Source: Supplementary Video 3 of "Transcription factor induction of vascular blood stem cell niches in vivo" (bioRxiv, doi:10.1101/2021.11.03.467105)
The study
The authors look for the transcription factors that control gene expression in the endothelial cells of the blood stem cell niche. In zebrafish embryos this niche is the caudal hematopoietic tissue (CHT), a venous plexus in the tail. They inject plasmids encoding candidate factors into one-cell embryos and follow fluorescent reporters in the living animals.

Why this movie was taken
It belongs to the time-lapse analysis of overexpression embryos, made to examine the cells that express the niche reporter. One embryo is shown, in a single panel, injected with ETV2, SOX7 and Nr2f2, all driven by the ubiquitous ubi promoter. Green: mrc1a 125 bp:GFP, a short enhancer reporter normally selective for CHT endothelial cells. Magenta: kdrl:mCherry, a pan-endothelial marker. Red arrows mark cells the authors want followed. The time-lapse lasts 20 h, one frame every 45 min, played at 7 frames per second; no clock is printed and the embryo's age at the start is not stated for this movie. Scale bar 100 µm.

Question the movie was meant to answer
How do the arrowed GFP-positive cells behave over time, in shape and position, and what relation, if any, do they have to the kdrl:mCherry-labelled vessels?

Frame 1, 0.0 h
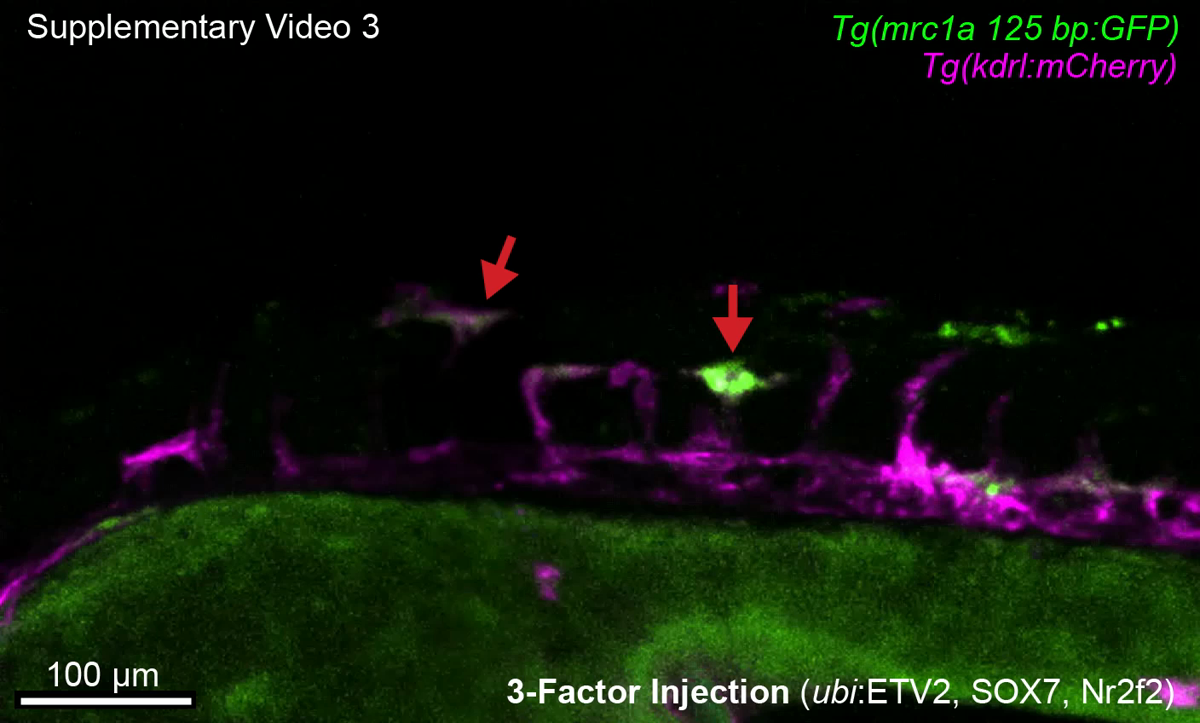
The transcription factors ETV2, SOX7 and Nr2f2 are being tested for whether together they can switch on a niche endothelial program outside the CHT. In other work, ETV2 starts endothelial fate, SoxF factors such as SOX7 support vascular differentiation, and Nr2f2 promotes venous identity. The combination would normally be expected only in endothelium, probably venous, but the ubi promoter can drive it in any cell that inherits plasmid, and inheritance is mosaic. The mrc1a reporter marks cells in which the niche enhancer is active, and kdrl:mCherry marks endothelium.

The view shows trunk above the yolk rather than the tail plexus. kdrl-positive axial vessels run along the yolk, and intersegmental vessels rise from them between the somites. Many appear short or incomplete, so the network is probably still sprouting, though a single plane could cut vessels off.

Scattered cells already have mrc1a enhancer activity. One arrowed cell, in the somite region above the axial vessels, is strongly GFP-positive with weaker mCherry and tapers to both sides, a spindle about 55 µm long lying along the body axis, as muscle fibres do. In other work ETV2 alone turns fast muscle fibres into endothelium (PMC3708712), so a converting muscle cell is a good candidate, but no muscle marker is shown and displaced endothelium remains possible. The other, more dorsal, is elongated and carries both reporters, consistent with endothelial character. Neither clearly belongs to a vessel yet. The yolk's diffuse signal could be autofluorescence or reporter activity in the yolk's syncytial layer.

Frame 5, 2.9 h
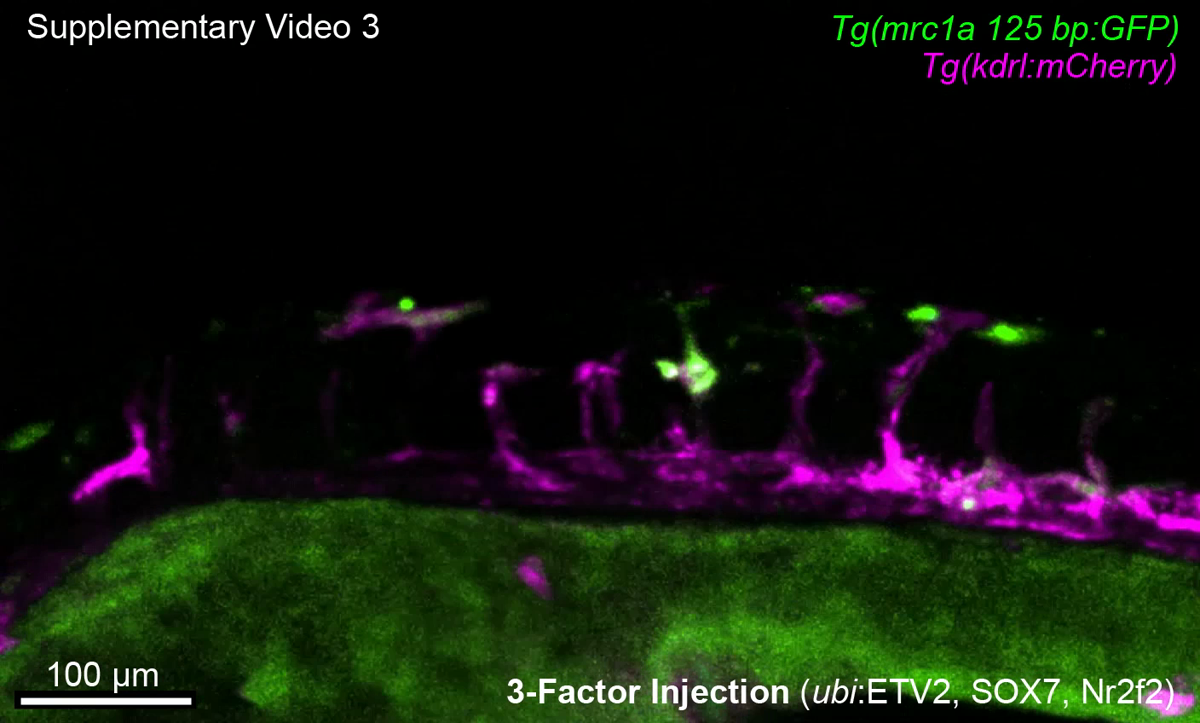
The strongly GFP-positive arrowed cell is reorganising along a new axis, as a migrating or sprouting endothelial cell might. It first draws in its two lateral processes and becomes compact by 1.4 h. It then sends a process dorsally, faint at 2.1 h and about 30 µm long with a spread tip by 2.9 h. In other work, ETV2-converted muscle fibres likewise retract from their long shape and then extend processes (PMC3708712). The new process probably reflects actin-driven protrusion along the route intersegmental vessels take, and a faint strand, present from the start, also runs ventrally toward the axial vessels, though no junction or lumen is resolved. The body is now two-lobed with patches of reporter overlap, suggesting kdrl activity too. The lobes could be a division, two adjoining cells or one cell changing shape.

The dorsal arrowed cell stays elongated and double-positive, its ventral process shortens, and a round GFP-positive body of unknown nature now sits against it. Just behind it, two intersegmental vessels that a thin double-positive strand had joined at mid-height lose that link between 2.1 and 2.9 h, so early connections here are not all stable. Farther back, an intersegmental sprout reaches the dorsal level and widens at its tip, supporting ongoing sprouting. The neighbouring GFP signal, initially patchy, now forms two compact cells.

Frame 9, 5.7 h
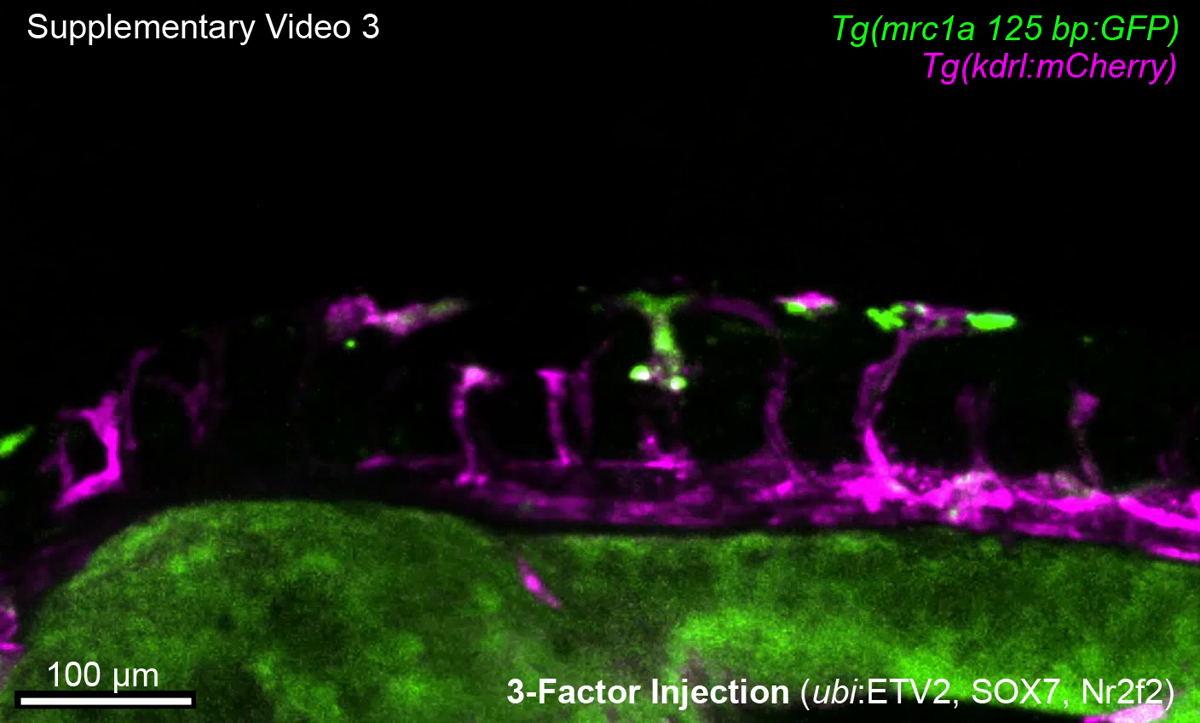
The strongly GFP-positive cell is moving into its dorsal process and taking the T shape typical of an intersegmental tip cell at the level where the dorsal longitudinal vessel forms. The stalk thickens from 3.6 h as the larger lobe empties into it, and by 5.7 h the top has spread into two arms spanning about 40 µm along the body axis. This favours shape change over division for that lobe. Two small rounded bodies carrying both reporters remain at the base; they could be attached neighbours, or shed or dying fragments.

Host vessels approach it from both sides. The next intersegmental vessel behind extends dorsally and bends forward until its kdrl-positive tip lies close to the nearer arm, as sprouts do before anastomosis, though contact is unproven. From 4.3 h the vessel ahead sends a thin kdrl-positive process dorsally, and by 5.7 h this curves up close to the front arm. Ventrally, a gap crossed only by a faint strand still separates the cell from the kdrl-positive stump on the axial vessels.

The dorsal double-positive cell broadens at its front end, and the round GFP-positive body, which lay over it at 5.0 h, is now clear of its ventral side, so that association was transient. Farther back, the two compact GFP-positive cells flank a sprout's dorsal end, and one becomes irregular, suggesting protrusion.

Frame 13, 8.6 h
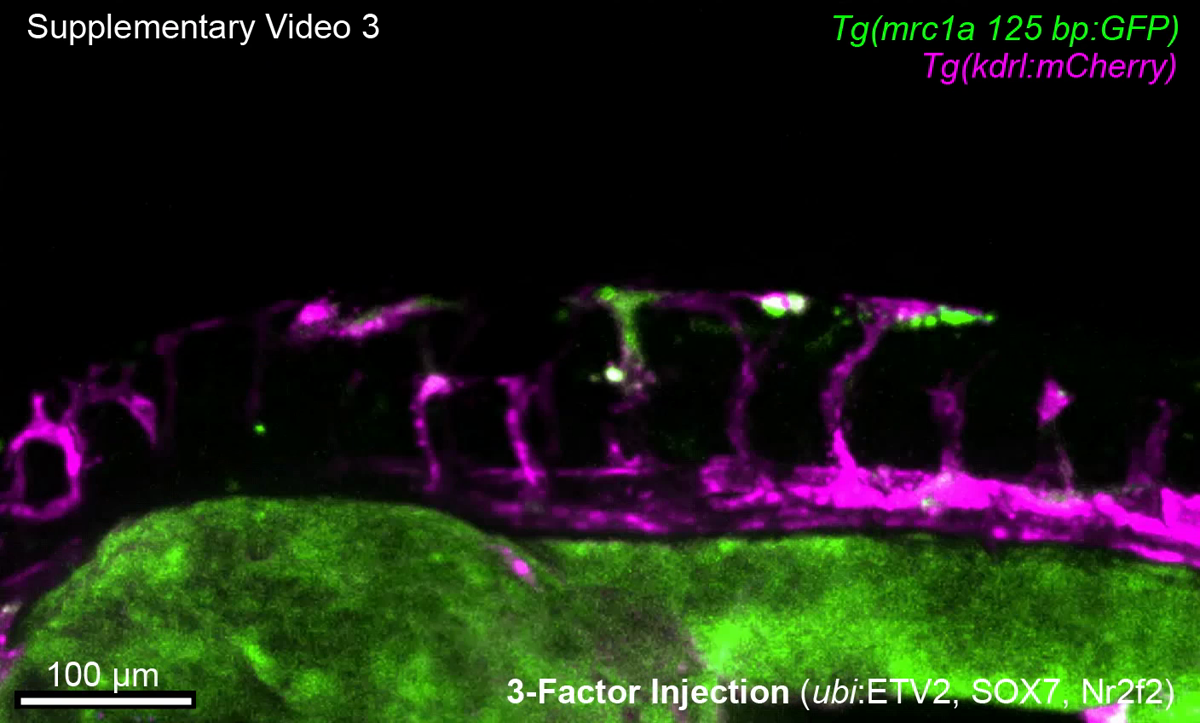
The strongly GFP-positive cell is settling into the vessel network rather than migrating further. Its T shape holds, and from about 7.1 h its rear arm meets the kdrl-positive arch of the vessel behind with no visible gap, consistent with anastomosis into the forming dorsal longitudinal vessel. On the other side, the thin process from the vessel ahead reaches its front arm by 6.4 h but is already fainter at 8.6 h, so this contact may not be stable. Shared junctions or a lumen remain unproven, and ventrally the gap to the axial stump persists. Its mrc1a signal has begun to weaken, by about a third along the stalk since 5.7 h.

Its base is breaking up and changing reporter balance: one rounded body shrinks to specks while the other stays bright, favouring shed or dying material there, and the foot of the stalk becomes more kdrl-positive with a short process pointing ventrally. The stalk and arms survive.

The dorsal double-positive cell lengthens along the body axis, and a thin strand now rises toward it from the intersegmental vessel below, suggesting it too is being incorporated.

Farther back, the irregular GFP-positive cell disperses into puncta by 6.4 h and its partner becomes beaded by 8.6 h. This looks more like fragmentation, probably death, than the protrusion I suggested earlier. Not every reporter-positive cell seems to persist.

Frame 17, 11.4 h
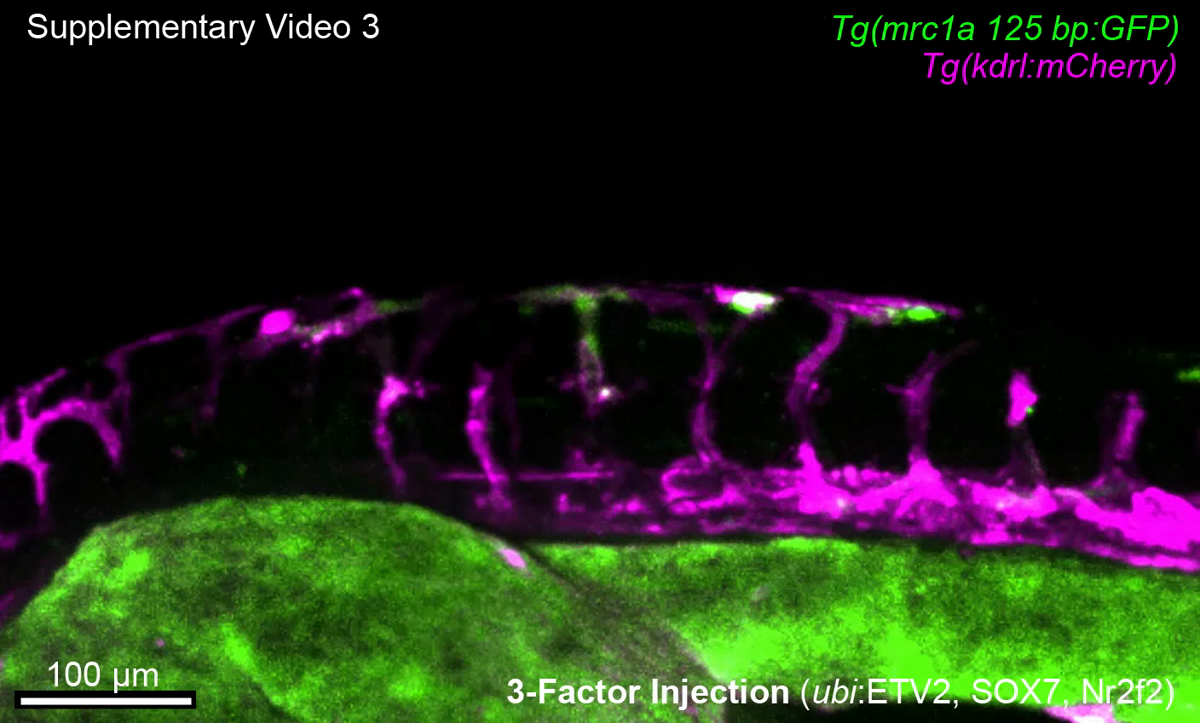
The strongly GFP-positive cell is remodelling into a segment of the vessel network while keeping its T shape. Its front arm lengthens from about 25 to 40 µm toward the dorsal double-positive cell, which fits an endothelial cell spreading along the dorsal longitudinal vessel. The thin process from the vessel ahead, which had touched this arm, is no longer continuous by 10.0 h, so that contact was transient. The cell's mrc1a signal keeps weakening, perhaps because the cytoplasm spreads thinner or the enhancer is less active; other cells staying bright argues against uniform bleaching. The bright body at its base persists until 10.7 h and is gone by 11.4 h, which supports shed material, though it could have left the plane. A second, smaller double-positive body on the other side of the base brightens and stays. The foot between them now carries kdrl signal around small dark cavities, with fine side processes, so it is probably living cytoplasm rather than debris.

The dorsal double-positive cell keeps its elongated form while a kdrl-positive arch appears over it and the strand from the vessel below thickens toward its rear.

Farther back, the beaded GFP-positive cell condenses into one compact body against a kdrl-positive dorsal arm, so the fragmentation I reported does not prove it died. Ahead of it, a two-lobed double-positive body merges into an elongated form with a kdrl-positive front process, suggesting incorporation into the dorsal vessel.

Host sprouting continues: a more posterior intersegmental tip extends filopodia-like processes, one elongating dorsally by 11.4 h.

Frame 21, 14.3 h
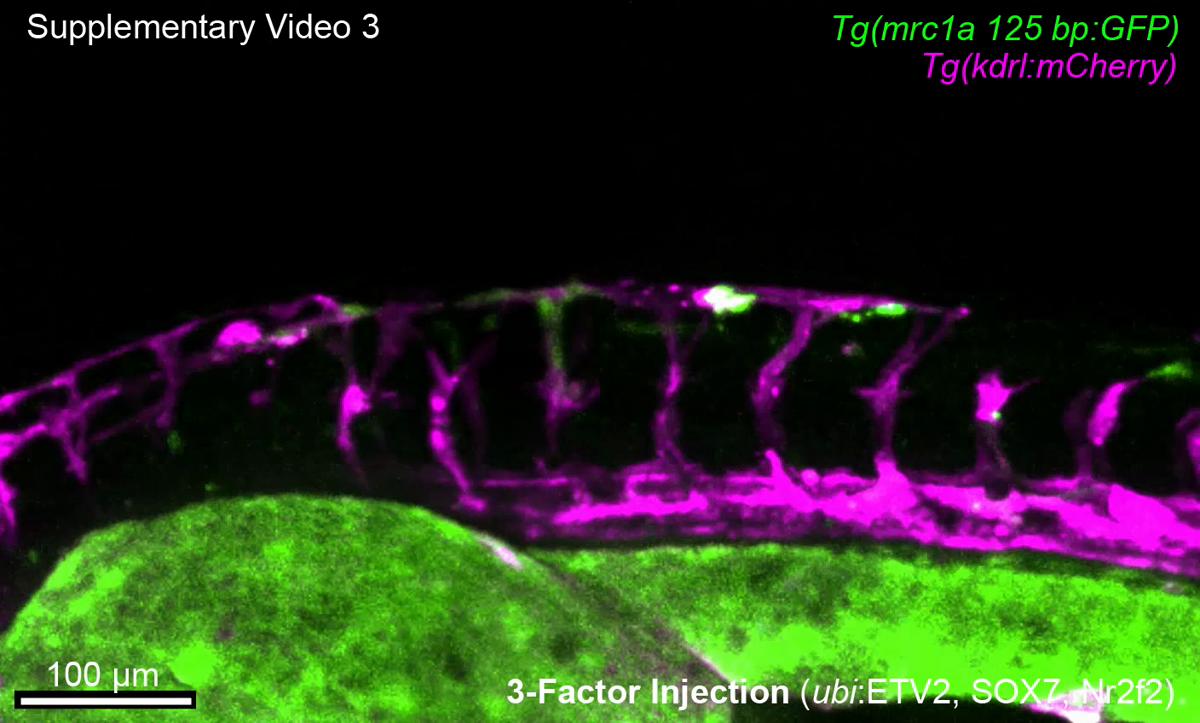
The strongly GFP-positive cell now looks close to forming the dorsal part of a composite intersegmental vessel. The small body at its base loses most of its mrc1a signal by 12.1 h but stays as a round, kdrl-positive body, while the foot beside it becomes clearly kdrl-positive with longer side processes. A kdrl-positive stem appears just beneath this foot from 12.1 h and by 14.3 h runs almost to the axial vessels, so the ventral gap I stressed earlier has largely closed. The foot itself extends ventrally while the old axial stump shrinks, so the link is probably made at least partly from above, though a host sprout or a focal shift could contribute. Its front arm, now about 50 µm, lies in a more continuous kdrl-positive dorsal vessel while its mrc1a signal weakens further, but a lumen or flow is still unproven. The vessel ahead again raises processes dorsally.

The dorsal double-positive cell now forms part of a kdrl-positive loop. Its GFP is strongest at the rear corner, where the strand from the vessel below meets it.

Farther back, a host intersegmental sprout extends dorsally, splits near its tip, and reaches the rear end of the dorsal vessel by 14.3 h, consistent with anastomosis. The GFP-positive body there elongates along the vessel but keeps separate beads, leaving its fate ambiguous. The next two sprouts send processes rearward and dorsally, so sprouting continues.

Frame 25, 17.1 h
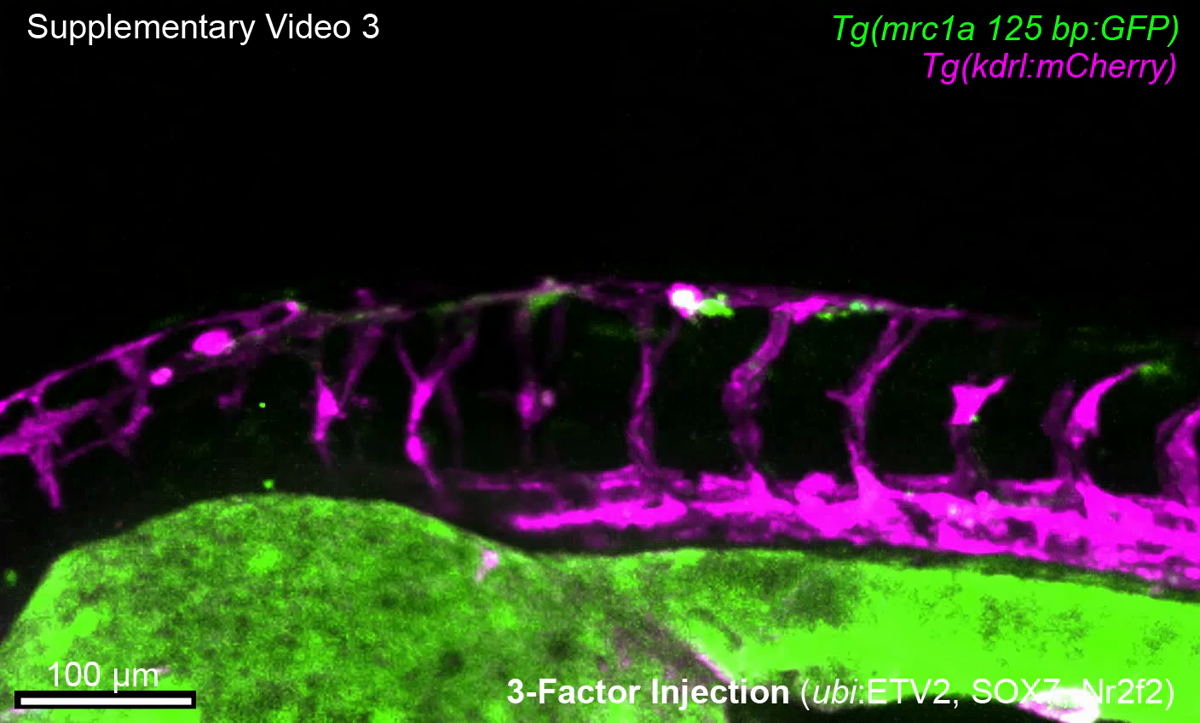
The strongly GFP-positive cell is resolving into a dorsal mrc1a-positive part and a kdrl-positive foot, joined by only a faint strand. Its stalk loses most mrc1a signal abruptly by 15.0 h, and kdrl signal there falls too, so enhancer decline alone does not explain it; the stalk has probably thinned or drawn its cytoplasm away, though movement out of focus could also dim it. GFP persists at the dorsal junction and along a thin, reporter-overlapping front arm that now helps bridge to the vessel ahead. The foot, by contrast, brightens into a compact kdrl-positive body with the round body still beside it. It may be a second cell, perhaps from one of the lobes seen at 2.9 h, or the other end of one stretched cell. The stem below it fades at 15.7 h but is visible again at 17.1 h, ending just short of the axial vessels, so the ventral link I reported at 14.3 h largely holds.

Farther back, the bright body on the dorsal vessel resolves into a rounded double-positive part and a GFP-dominant neighbour, perhaps two cells or a fragmenting one. The beaded GFP-positive body behind dims into specks, making death more likely. Host vessels keep growing: the dorsal vessel extends a thin rear process, one sprout's slender process thickens, and the next curves up to a GFP-positive patch, though contact is unproven.

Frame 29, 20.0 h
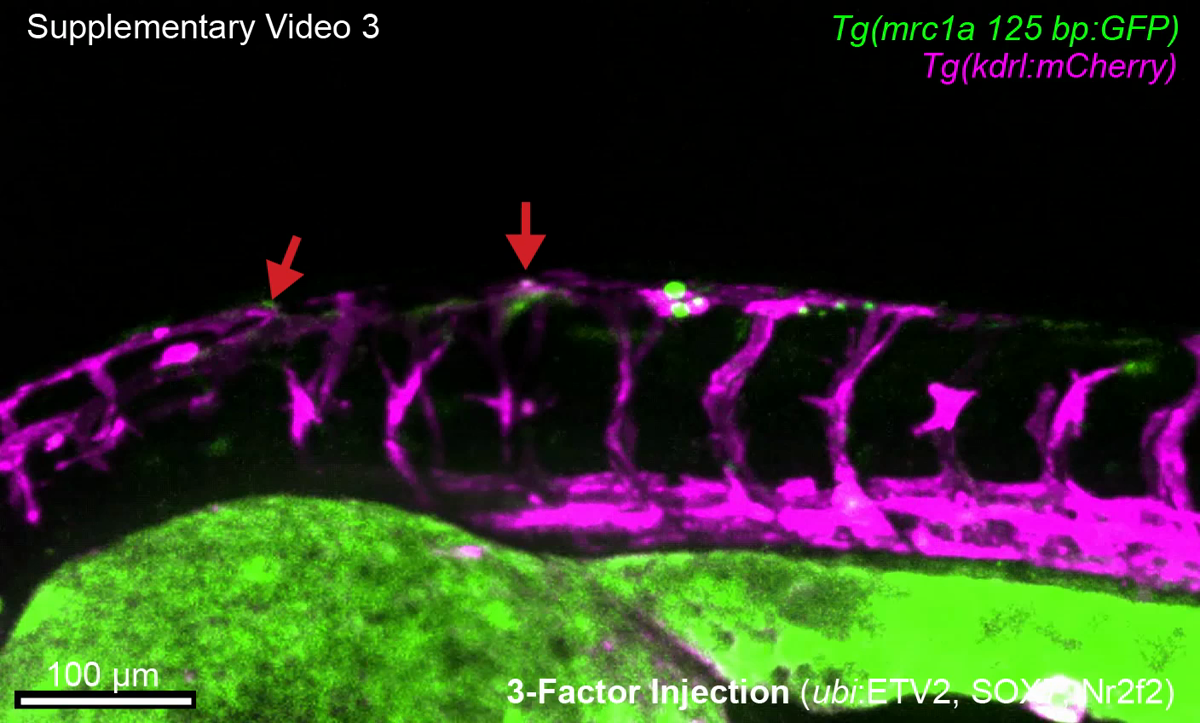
Both arrowed cells end the movie as thin, weakly mrc1a-positive stretches of the kdrl-positive dorsal longitudinal vessel. The cell that began as a strongly GFP-positive spindle keeps its signal at the dorsal junction, and more weakly along the front arm. The dorsal one is reduced to a small patch capping the corner of the kdrl-positive loop at the vessel ahead. Both have gone from isolated cells to apparent members of the host network, though a lumen, flow and their origin remain unproven.

Below the first cell, a faint kdrl-positive strand links the junction to the foot, now a strongly kdrl-positive, cross-shaped body with side processes. The round body still sits beside it, with little GFP left but kdrl signal bright, and the stem runs on toward the axial vessels. Endothelium therefore spans this intersegmental position, and the foot, continuous with the arrowed cell's base since early in the movie, probably derives from it and has lost mrc1a activity, although a host contribution cannot be excluded.

Farther back, the bright double-positive body breaks into smooth round GFP-positive beads from 18.6 h, suggesting apoptosis. The vessel around it stays continuous, so loss appears confined to single cells. One host sprout becomes star-shaped with several processes, probably still exploring.

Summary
ETV2, SOX7 and Nr2f2, driven mosaically by ubi, were meant to turn on a niche endothelial program outside the CHT. In the trunk, scattered cells had mrc1a enhancer activity from the start, while kdrl-positive intersegmental vessels were still growing. One arrowed cell began as an isolated, strongly GFP-positive spindle along the body axis, like a muscle fibre. It withdrew its lateral processes by 1.4 h, extended dorsally by 2.9 h and became T-shaped, like an intersegmental tip cell, by 5.7 h. Its rear arm met the neighbouring vessel by about 7.1 h. A thin process from the vessel ahead touched its front arm at 6.4 h but was lost by 10.0 h; the arm itself then lengthened. One bright body at its base vanished by 11.4 h; a smaller one lost most GFP by 12.1 h but stayed kdrl-positive to the end. Its mrc1a signal weakened from about 6 h, and its stalk went dim at 15.0 h, leaving GFP at the dorsal longitudinal vessel and a kdrl-positive foot below. The dorsal, double-positive cell lengthened along the same vessel, joined a kdrl-positive loop and ended as a small GFP patch. Elsewhere, some reporter-positive cells broke into beads, probably dying, while host vessels kept sprouting and joining.

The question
The movie answers this partly. Both arrowed cells change from separate, process-bearing cells into thin cells aligned with the kdrl-positive network. The strongly GFP-positive cell shows this best: a spindle at 0.0 h, T-shaped at 5.7 h, joined in appearance to the vessel behind by 8.6 h, and within a continuous dorsal vessel from 14.3 to 20.0 h. Much of its displacement relative to vessels is dorsal extension and spreading, rather than long-range migration. The dorsal cell's integration is less certain because its final signal is small. Integration is the best reading, but junctions, a lumen and flow are not resolved. In other work ETV2-expressing fast muscle fibres retract, extend processes and join vessels (PMC3708712), which fits the first cell. Trunk mrc1a signal is nearly absent in the control embryo of Supplementary Video 1, so ectopic activity depends on the factors; without a lineage label, this movie cannot show what these cells were before.

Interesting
1. mrc1a signal falls in the arrowed cell as it joins the vessel. Along the stalk it halves between 5.7 and 11.4 h, and is almost gone by 15.0 h. The enhancer may quieten as injected factors decline or vessel signals take over, although thinning or focus could contribute; kdrl signal in the stalk also drops at the end, while the foot below becomes strongly kdrl-positive. Dimming is clear; cause is uncertain. Test with a destabilised reporter, a nuclear lineage label and tagged factors.

2. Some reporter-positive cells fragment while the vessel around them persists, notably the smooth beads at 18.6–20.0 h. Excess factor or failed integration may kill them; ETV2-converted fibres sometimes appear to undergo apoptosis (PMC3708712). Apoptosis is probable but unproven here, and an earlier beaded cell condensed before dimming to specks. Test with annexin V or a caspase reporter, and macrophage imaging, against control plasmid.

3. The T-shaped cell occupies an intersegmental position where the host vessel is only a ventral stump at 5.7 h. That stump shrinks, and by 14.3 h a kdrl-positive stem runs down from the cell's own foot almost to the axial vessels. It may substitute for a host tip cell and build the segment from above. This is speculative, since a host vessel may lie out of plane. Test by laser-ablating the cell, with z-stacks, junction labelling and microangiography.

